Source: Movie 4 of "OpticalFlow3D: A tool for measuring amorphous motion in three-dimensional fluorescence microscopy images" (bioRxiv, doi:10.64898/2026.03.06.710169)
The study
The authors present software that calculates a motion vector at every pixel of a fluorescence time lapse (optical flow), without segmenting objects, and try it on examples from single cells to a whole embryo.

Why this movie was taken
It is a two-channel example for comparing the motion of two differently shaped structures in one cell. Living human U-2OS cells, with no drug treatment described, were transfected with mStayGold-RLC (labels non-muscle myosin II) and mApple-LifeAct (labels actin) and filmed about 24 h later by Airyscan confocal. Left panel: myosin II, grey. Middle: actin, grey. Right: merge, myosin II green and actin magenta, so overlap looks white. The blue and orange boxes mark fixed regions that the authors analysed separately. One stack of 3 slices (0.3 µm apart) was taken every 30 s for 15 min; whether a single slice or a projection is shown is not stated. Clock is MM:SS; playback 6 frames per second. Scale bar 5 µm; each panel is about 32 µm wide.

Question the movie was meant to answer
How do myosin II and actin each move over time, across the cell and within the boxed regions, and how do their motions compare?

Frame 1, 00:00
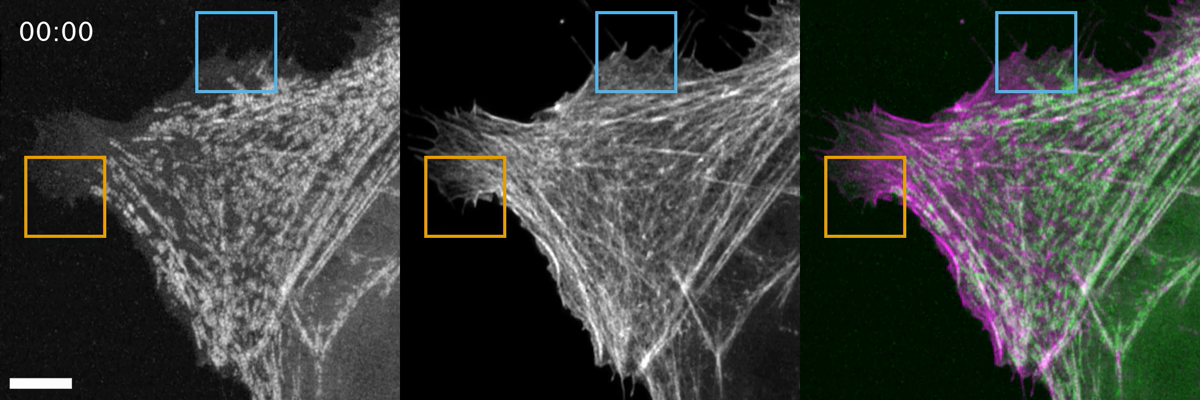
This U-2OS cell is spread flat and probably held under tension by a contractile actin–myosin network. Actin filaments polymerise at the cell margin, where they push the membrane outward, and deeper in they are bundled into stress fibres. Non-muscle myosin II assembles into short bipolar filaments that pull on actin. In other U-2OS cells, curved actomyosin arcs flow from the edge toward the cell centre and fuse into thicker contractile bundles (PMC4714978). LifeAct reports filamentous actin, and labelled RLC, a myosin II light chain, reports where the motor is, not how hard it pulls. The movie will test whether the two move together or separately.

At the start the cell is already polarised into protrusive margins and a contractile interior. The left protrusion and the upper margin, each sampled by a box, hold a fine actin meshwork ending in small spikes. The left protrusion carries mainly diffuse myosin with one barely visible cluster, whereas the upper protrusion already has discrete clusters at its base, next to the stress fibres. Farther inward, myosin clusters line up in rows along those fibres, as expected of filament stacks. Thick bundles follow the concave lower-left edge, which probably bears tension between adhesions, though adhesions are unlabelled. Finer, crisscrossed actin fills the centre. Flow direction and speed cannot be judged from one frame.

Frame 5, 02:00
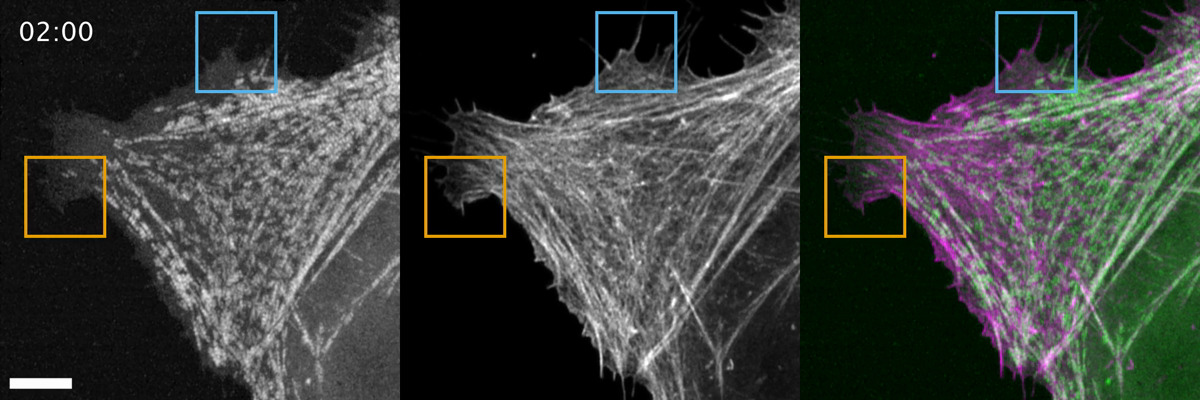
The cell's interior is flowing inward as one contracting network, with myosin II and actin moving together away from the left protrusion. Across the centre, RLC clusters travel about 0.4 µm/min and the LifeAct texture about 0.3 µm/min in nearly the same direction, so both shift by more than half a micrometre in two minutes. The lower end of the concave-edge bundle and the upper-right fibres barely move, so this is flow past anchored margins and not drift of the whole cell. Stress fibres and myosin rows keep their arrangement while being carried along.

The left protrusion's far margin draws back by about 1.5 µm and its LifeAct signal thins, leaving spikes standing in front of it. On its lower edge, actin instead builds a spike that is long and curved by 01:00, then shortens to a stub by 02:00 as the sheet around it advances. This fits bundled filaments extending first and branched polymerisation filling in beside them, although folding back of the spike could also shorten it. A faint RLC doublet behind that edge brightens, probably by filament growth. On the upper margin, spikes lengthen and the edge between them becomes scalloped, while bright myosin clusters persist at the protrusion's base.

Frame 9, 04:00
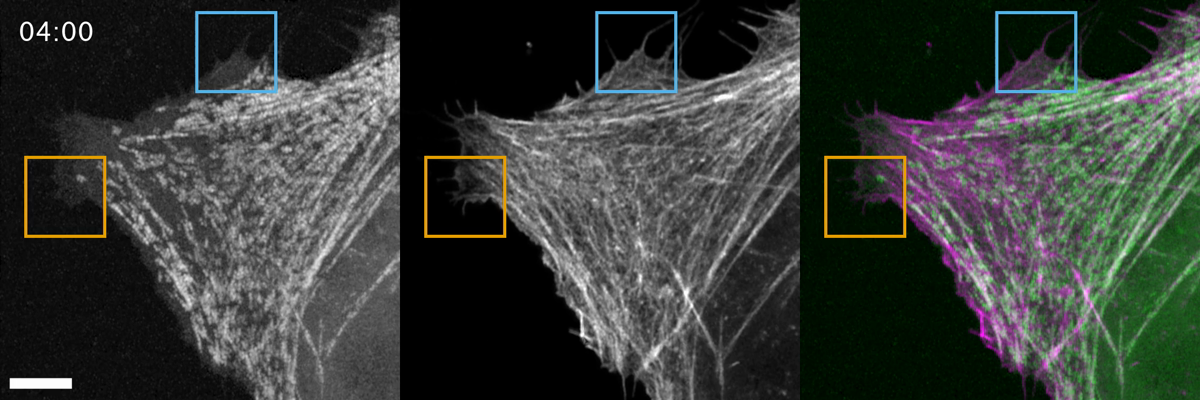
Myosin II filaments are accumulating inside the left protrusion and being drawn inward while that protrusion retracts. The RLC doublet in the box, distinct by 02:00, compacts into one bright cluster by 03:00 and keeps brightening to 04:00. It moves toward the neck by about 0.8 µm over the two minutes, close to the speed of the interior flow. This fits local growth of filament stacks on actin that is itself flowing rearward, though movement into focus could add to the brightening. A second cluster sits near the protrusion's neck. Neither arises at the rim, which draws back until 03:30, exposing short spikes, and then begins to recover.

The interior network still flows inward at about 0.3 µm/min, with myosin and actin in step. The neck end of the concave-edge bundle slides along the bundle while its lower end hardly moves, as expected if the bundle shortens toward an anchored end. Outside it, actin throws out short spikes and a folded, bright rim. Successive spikes appear farther down that edge, either because bundles sweep sideways or because new ones form there. On the upper margin, spikes persist with curved edges strung between them, and myosin clusters remain at their base.

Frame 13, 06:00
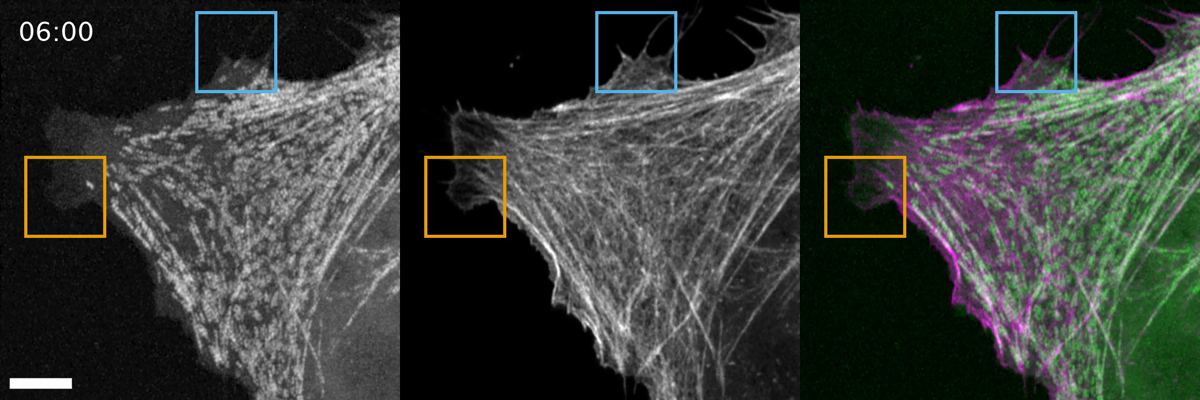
Edge advance and inward myosin movement now run in opposite directions within the left protrusion. Its boxed margin spreads outward by up to about 1 µm, its spikes there shorten, and it becomes a broad, smoother lobe with a thin LifeAct-rich rim by 05:30 to 06:00. This fits a switch from bundled spikes to branched, sheet-like growth. Meanwhile, the boxed RLC cluster keeps moving toward the neck, by about 0.8 µm over the two minutes, and stops brightening after 04:30. Its unchanged speed suggests that it is carried by inward-flowing actin or pulls itself along it, whatever the rim is doing. The interior network flows the same way at just under 0.3 µm/min.

Myosin also assembles in the upper protrusion. An RLC cluster appears close behind its rim at 04:30 and two are distinct by 05:00 to 06:00, well apart from those at its base. The protrusion begins to shrink back between its spikes at 05:30, so new stacks and retraction coincide there, though the movie cannot say which drives which. On the concave edge, a bright actin rim appears at 05:00, is gone by 05:30, and another forms farther up by 06:00, which suggests repeated ruffling or folding.

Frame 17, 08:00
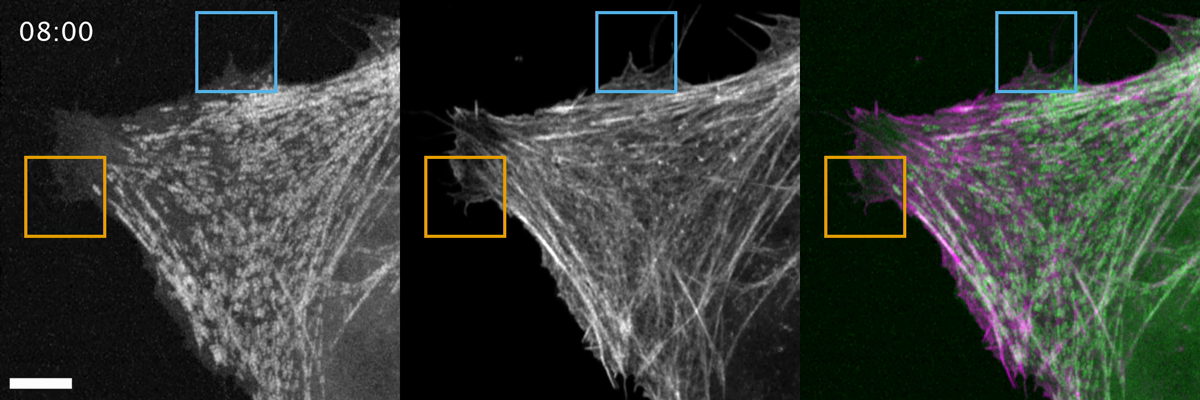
The upper protrusion is retracting fast: its sheet inside the box loses about a third of its area in two minutes and thins into concave edges between spikes. The myosin clusters that had formed behind its rim draw back toward the stress fibres at 06:30 and are no longer separate from them by 08:00. This fits inward flow gathering peripheral actin and myosin into the bundles as the edge withdraws.

The left protrusion returns to spiky growth. Its tip spreads farther with a bright actin rim at 06:30, then spikes reappear around it and the margin there draws back by about 1 µm by 08:00, while the boxed lobe loses little area. The boxed RLC cluster meanwhile moves another 0.7 µm inward, toward the end of the concave-edge myosin row, so it is not simply following the edge. It may eventually join that row.

On the concave edge, the folded rim subsides and the actin bundle beside it becomes straighter and brighter relative to the interior. Its RLC signal does not brighten, so actin is packing or being added without a matching gain of myosin. The central network, with its myosin rows, still moves inward at about 0.2 µm/min, somewhat slower than at the start.

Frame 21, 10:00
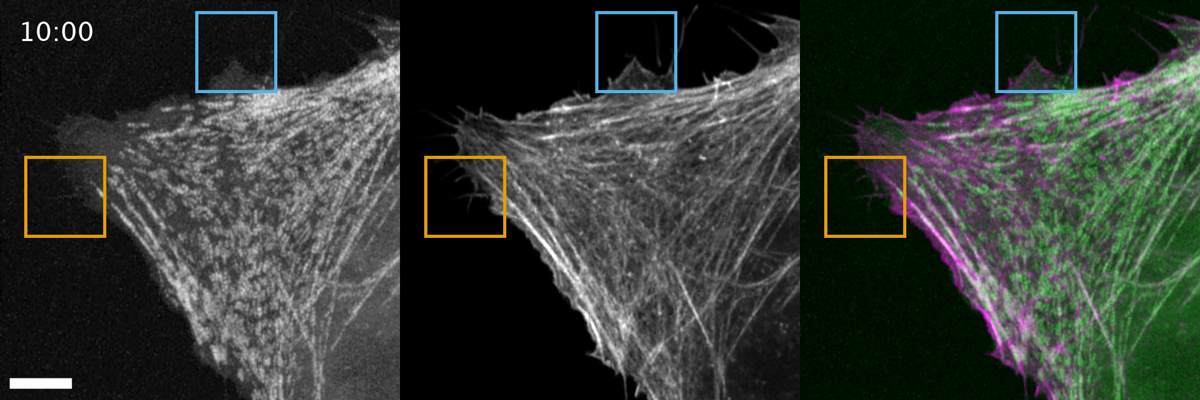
The left protrusion is now withdrawing into its neck while the concave edge behind it consolidates. Inside the box the actin sheet loses about a quarter of its area and leaves thin spikes projecting from the margin, probably retraction fibres marking where the edge had been. The tracked RLC cluster slows and now lies at the tip of the concave-edge myosin row, in line with it, as expected if inward-moving filaments feed the existing bundle. The bundle's actin grows brighter relative to the interior, but its myosin does not, so tighter actin packing is as likely as new material. The central flow is at its slowest, about 0.2 µm/min, with myosin and actin still aligned.

Outside that bundle, a small actin fin forms by 08:30 and appears progressively farther down the edge until 09:30, its tip shifting nearly 4 µm in a minute. Unlike the earlier rims, this one looks like a sideways sweep, although successive new fins remain possible.

The upper protrusion's shrinkage pauses: sheet fills in around one spike while the notch beside it deepens. A long filament attached at that notch loses its base by 10:00, as expected of a retraction fibre breaking away from the cell. A folded, actin-rich ruffle also appears farther along that margin by 09:30.

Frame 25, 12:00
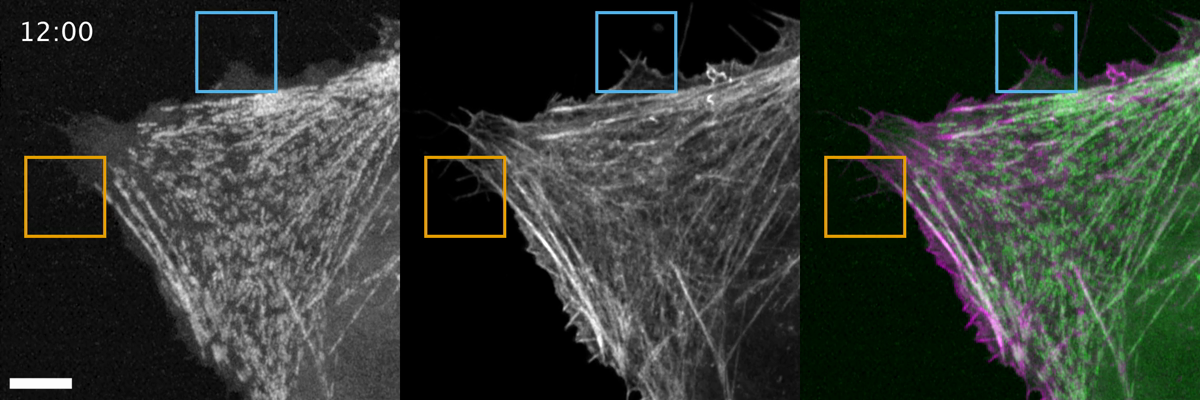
The concave edge is building new actin sheet outside its contractile bundle while the bundle keeps sliding inward along its length, so protrusion and contraction run side by side within a micrometre or two. A thin LifeAct-rich fin bulges from mid-edge at 10:30, spikes stand out farther down by 11:00, and by 12:00 a serrated strip lines much of the edge. Its outline is redrawn every 30 s, as expected of repeated branched growth and collapse around bundled spikes, and it carries only diffuse myosin. Behind it, the bundle resolves into several straight, parallel cables with matching RLC rows, whose clusters are clearly better aligned than at the start. This fits filaments aligning along tension, though a slight focus change could also sharpen them.

The left protrusion keeps narrowing, and its boxed sheet loses more than a third of its area. Spikes there stay in place as the margin slides back past them, so they look longer because they are being exposed, as retraction fibres are. The broken filament above the upper protrusion rounds up into a loose blob by 11:30, consistent with collapse after its attachment was lost. Along that margin the ruffle curls into a bright, folded actin structure without matching myosin enrichment, while the boxed meshwork persists and becomes spikier.

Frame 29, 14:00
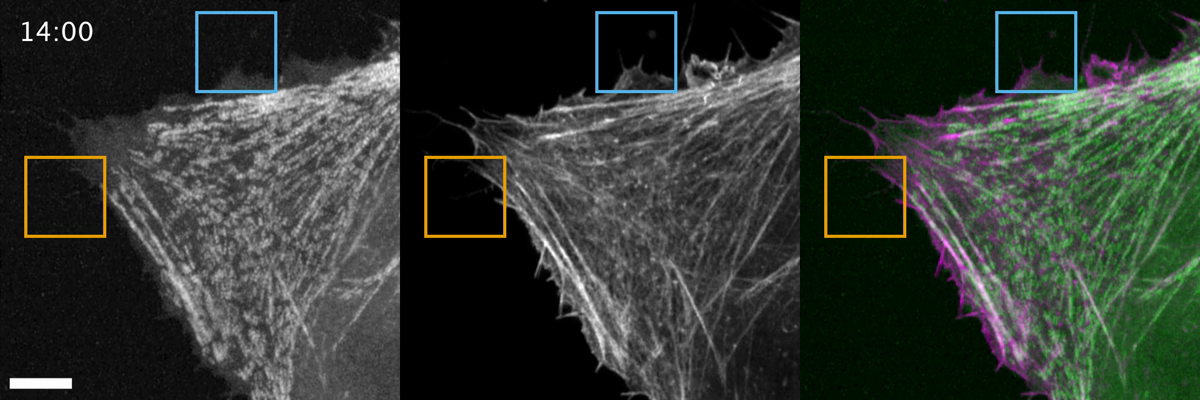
Actin spikes on the concave edge swing sideways beside the contractile bundle. One spike near mid-edge points almost straight out at 13:00, then leans down the edge until it makes an angle of roughly 55° with the bundle by 14:00. Its tip travels about 1.5 µm every 30 s and its base less than half as far in all. This fits a filopodium pivoting while its root drifts, although replacement by differently angled spikes remains possible. Filopodia of other cells sweep about their base (PMC8960877), and in fibroblasts the sideways drift of actin bundles follows the rearward flow they are embedded in (PMC7296148). Pivoting also offers another explanation for the earlier apparent sweeps. The sheet between spikes widens at 12:30, then retracts and leaves webbed points, so the new margin is not yet stable. The spikes gain no myosin clusters.

The left protrusion's boxed sheet shrinks by another third, leaving a few thin retraction fibres that fade but do not move, and long fibres still project from the tip. The central actin–myosin network keeps flowing inward together, slightly faster than before, at 0.2 to 0.3 µm/min. The upper ruffle keeps refolding and broadens by 14:00 without matching myosin enrichment, indicating sustained local actin remodelling.

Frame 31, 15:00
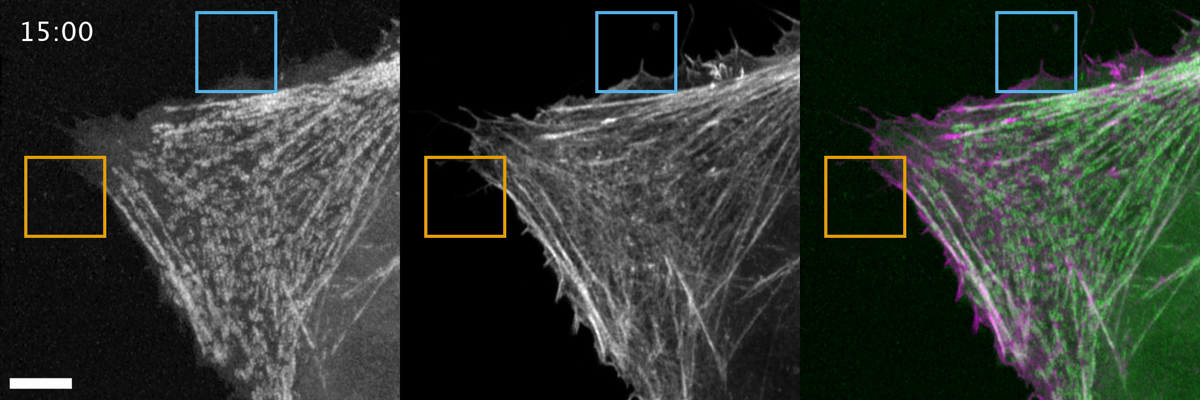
Actin spikes keep turning over on the concave edge while the myosin-bearing cables behind them persist to the end. The spike that had leaned down the edge is replaced by a short, looped structure at 14:30, probably through collapse or folding. Farther down, one spike points outward at 14:30 and a similar one leans along the edge by 15:00, again fitting pivoting, though replacement is possible. Short new spikes appear nearer the left protrusion, and none contains distinct RLC clusters.

The boxed upper meshwork sinks back, leaving one prominent spike by 15:00. The neighbouring ruffle breaks into short, bright pieces without matching myosin enrichment, as expected if its folded actin is disassembling, although refolding could look similar.

The central network is still flowing inward, with RLC clusters at about 0.3 µm/min and actin close behind. Over 15 minutes its myosin and actin have travelled together by roughly 4 to 5 µm, while the lower end of the concave bundle moved by well under 1 µm. Inside the cell the two therefore move as a coupled, contracting network. At the rim actin also reshapes within 30–60 s, a faster motion that the diffuse myosin there does not share.

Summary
This cell is contracting. Its interior actin–myosin network flowed inward, away from the left protrusion, for all 15 minutes, travelling roughly 4 to 5 µm at the centre. The lower end of the concave-edge bundle and the upper-right fibres stayed almost fixed, so this is flow relative to anchored margins. Meanwhile both boxed protrusions lost about three-quarters of their sheet area, out of step. The left one retracted to 03:30, spread as a smooth lobe around 06:00, turned spiky by 08:00 and then withdrew, leaving retraction fibres. The upper one shrank mainly from 05:30 to 08:00, paused, then sank to one main spike at 15:00 beside a folded ruffle without matching myosin. Myosin clusters grew behind both rims, from a faint doublet at 00:00 on the left and from 04:30 in the upper protrusion, and were drawn toward the bundles. The concave-edge bundle became straight, parallel actin cables with aligned myosin rows by 12:00. Outside it, actin repeatedly built and lost fins and spikes.

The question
In the interior, myosin II and actin move largely together. Their directions agree closely. Central myosin speed falls from about 0.4 µm/min at the start to just over 0.2 at 08:00–10:00 and ends near 0.3; actin follows the same course slightly slower, although its fainter, overlapping texture is harder to track. In the left box, the RLC cluster moved inward at about 0.4 µm/min from 02:00 to 06:00, matching that flow, and slowed to about 0.2 by 10:00. It kept going while the rim advanced and withdrew. In the upper box, discrete myosin clusters sat at the base throughout the first 8 minutes and new ones near the rim were pulled back. The motions differ at the rims, where spikes and sheets change within 30–60 s and spike tips swing roughly 3 µm/min (13:00–14:00) with only diffuse myosin. Actin flow inside the left box could not be followed reliably, and late motion in both boxes partly reflects loss of cell area.

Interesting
First, the protrusion may supply myosin to the concave-edge row: the left cluster grows until 04:30 and aligns with the row by 10:00. In other U-2OS cells, arcs fuse into thicker bundles as they flow inward (PMC4714978). I am confident of the path, less so of the joining, which rests on one cluster, and the row's RLC signal does not rise. Photoconverting RLC in the protrusion would test delivery; inhibiting ROCK would test dependence on myosin activation.

Second, the concave bundle seems to shorten. Its neck end slides nearly 3 µm toward the almost fixed lower end, its myosin becomes better aligned, and its actin brightens from about 06:00 to 10:00 before dimming again. Contraction might pull the protrusion back, or weakening adhesion there might let the bundle shorten. The movement is clear, the cause unknown. Traction force microscopy, laser cutting of the bundle and an adhesion marker would separate these.

Third, spikes outside that bundle seem to pivot (13:00–14:00) without local myosin stacks. Sideways drift set by actin flow (PMC7296148), twisting of the filopodial core (PMC8960877) or membrane tension could swing them. I am moderately sure, since replacement could mimic pivoting. Imaging every 1–2 s with fascin and myosin X labelled would decide.

